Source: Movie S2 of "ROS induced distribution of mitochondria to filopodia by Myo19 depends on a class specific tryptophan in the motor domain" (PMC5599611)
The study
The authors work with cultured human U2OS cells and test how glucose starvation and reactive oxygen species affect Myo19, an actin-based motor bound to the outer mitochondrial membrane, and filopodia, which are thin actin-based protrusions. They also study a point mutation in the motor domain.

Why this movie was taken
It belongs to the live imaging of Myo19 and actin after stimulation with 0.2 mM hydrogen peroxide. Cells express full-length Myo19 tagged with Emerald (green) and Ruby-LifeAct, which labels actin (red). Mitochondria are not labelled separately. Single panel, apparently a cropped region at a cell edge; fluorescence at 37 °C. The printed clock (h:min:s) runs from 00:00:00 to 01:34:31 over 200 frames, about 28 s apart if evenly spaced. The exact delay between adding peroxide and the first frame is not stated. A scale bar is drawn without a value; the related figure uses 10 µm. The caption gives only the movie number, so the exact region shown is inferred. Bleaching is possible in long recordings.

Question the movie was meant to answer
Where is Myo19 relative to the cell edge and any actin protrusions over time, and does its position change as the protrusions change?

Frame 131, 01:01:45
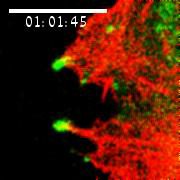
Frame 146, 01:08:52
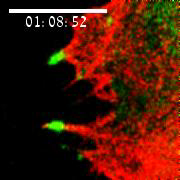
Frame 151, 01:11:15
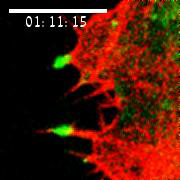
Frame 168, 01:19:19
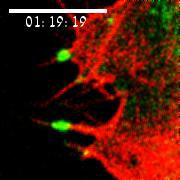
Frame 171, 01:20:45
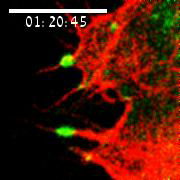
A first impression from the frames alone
Thin actin filaments emerge past both long-standing Myo19 caps, so Myo19 changes from tip cap to shaft or base body. Frames: for about 40 min both deposits are the outermost visible structure. A LifeAct nub then appears ahead of the lower one at about 1:07-1:09 and ahead of the upper one at about 1:15. Both lengthen into thin filaments while the deposits do not follow. Inference: either polymerisation restarts and outruns a bulky or stalled motor cargo, or new filaments nucleate on or beside the deposit. This separates Myo19 position from protrusion extension, which a simple tip-motor picture does not predict. A dim older filament coming into focus is a weaker alternative, especially for the upper protrusion.

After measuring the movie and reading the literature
Thin actin appears beyond two Myo19 tip caps
In one recording, thin actin filaments become visible beyond both of the two large clumps of the motor Myo19 that had been the outermost structures, and the clumps do not follow, but only one of the two filaments is seen to lengthen and a change of focus may contribute.

The decisive tests, z-stacks, a membrane dye and unclipped data, cannot be run on these files. One test that could be run went partly against a clean growth reading: the field jumps by up to 7 pixels in both onset windows, and thin actin elsewhere steps up at the same time, most strongly at frame 167 when the upper filament appears.

What is seen is still real. Two large Myo19 deposits sit at the ends of two protrusions for about 40 minutes. Afterwards, in 2 of 2, LifeAct lies beyond them. Ahead of the lower cap it never exceeds 15 grey levels in frames 101-141 and never falls below 28 in frames 146-165; ahead of the upper it changes similarly, but persistently only from about frame 168. Neither cap follows. Both move about 1.1-1.3 um rearward while the field moves -0.4 pixel along that axis, and both stay bright.

Lengthening is visible in 1 of 2. The lower front, measured from the cap, advances in order across eight frames at about 0.5 um/min, while cap width and edge sharpness hardly change. That favours growth. The upper filament appears nearly full length in one or two frames with the largest field-wide step, so an older filament coming into view is the likelier account there. The first reader ranked focus as weaker, especially doubtful for the upper; I raise it.

These events belong to a field-wide wave of filopodia, matching the paper's statement that stable filopodia form after one hour. Nothing here shows that Myo19 starts new filaments. Simple outrunning is not favoured: the lower front moves at about 8 nm/s, against 50-60 nm/s published for Myo19-dimer mitochondrial vesicles, though the conditions differ. Anchoring, jamming or a separate new bundle all remain possible and untested. My earlier idea that actin fills the cap and then emerges is withdrawn, because cap actin signal falls before or at emergence.

There is no independent repeat: 0 of 2 other movies. S2 is a crop of S1, and S3 shows a filopodium passing beside, not through, a still spot.

Fig 3a shows the lower filament beyond its cap without comment. Figs 1, 2 and 4 do not show this experiment. The nearest known work is second-phase filopodial extension with myosin X, where the motor travels with the new tip; the companion Myo19 paper models stall and catch-up. What remains new is small: in one cell, 2 of 2 large caps end behind the visible actin, with growth seen once. It is a caution against reading Fig 3a as continuous tip tracking.

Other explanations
1. Older dim protrusion entering focus, swaying into plane or filling with LifeAct: about 25% lower, about 55% upper. For: coincident field jumps and thin-area steps, strongest at f167 with the upper onset; gradual sharpening over the recording; early off-edge Myo19 spots without visible red links suggest LifeAct-dark protrusions. Against, lower: after the transient, the front stays out and had advanced in order; cap width and brightness steady; red behind the cap was 93-200 grey from f98 (but only 36-114 at f58-88) while ahead was 4-12.
2. New filopodium nucleated beside the cap or from the adjacent edge: about 35%, overlaps the best explanation and is compatible with the pixels. S3 shows one passing beside a separate spot.
3. Polymerisation outruns a freely moving motor: about 10%; speed comparison against, load unknown.
4. Myo19 at the new tip lost to bleaching (authors' account of capless tips): below 10% for the caps, which stay bright; green/red along the new filaments (mostly 0.2-0.4) resembles or slightly exceeds capless ones (about 0.2), with no tip spot. Dim Myo19 is not excluded.
5. Compression/display artefact: below 3%; seen in S1, S2 and Fig 3a.

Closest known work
Nearest: PMC5651867 (opened): myosin X filopodia pause, then launch a second extension from the former tip. Same: renewed extension from an old loaded tip. Differs: myosin X travels with the new tip.
PMC5599584 (opened, companion): stall and 'catch-up' model for Myo19 in growing filopodia. Same: allows lag. Differs: kinetic model; 0 of 2 caps caught up in the remaining 15-25 min.
PMC11527427 (opened): Myo10 traffic jams at U2OS filopodial tips. Same: crowded tips; differs: no overtaken stationary cap in the passages read.
PMC9065997 (opened): Myo19 speed.
PMC5599611 (opened): same event drawn in Fig 3a, undescribed.
Left as new: the description and measurement that 2 of 2 large Myo19 caps were left behind the visible actin end, with growth visible in one.

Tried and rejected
Actin penetrating the cap as the cause of emergence: dropped, because cap red falls before or at emergence in both caps. The axial front in a check is also erratic after f148 (values from -4 to 24), so only the angular-fan front is used; even that wobbles by several px after f151. Field-drift explanation of the rearward caps: rejected (-0.4 px). Field-wide Myo19 deposit count: dominated by intracellular puncta, no denominator. S2 length trace: noisy; the lower trace even drops to 0 once near 84 min. Small lower spot: too noisy to count. First registration failed, local search succeeded. Ten-frame averages found no filament ahead before onset, but clipping limits that negative.

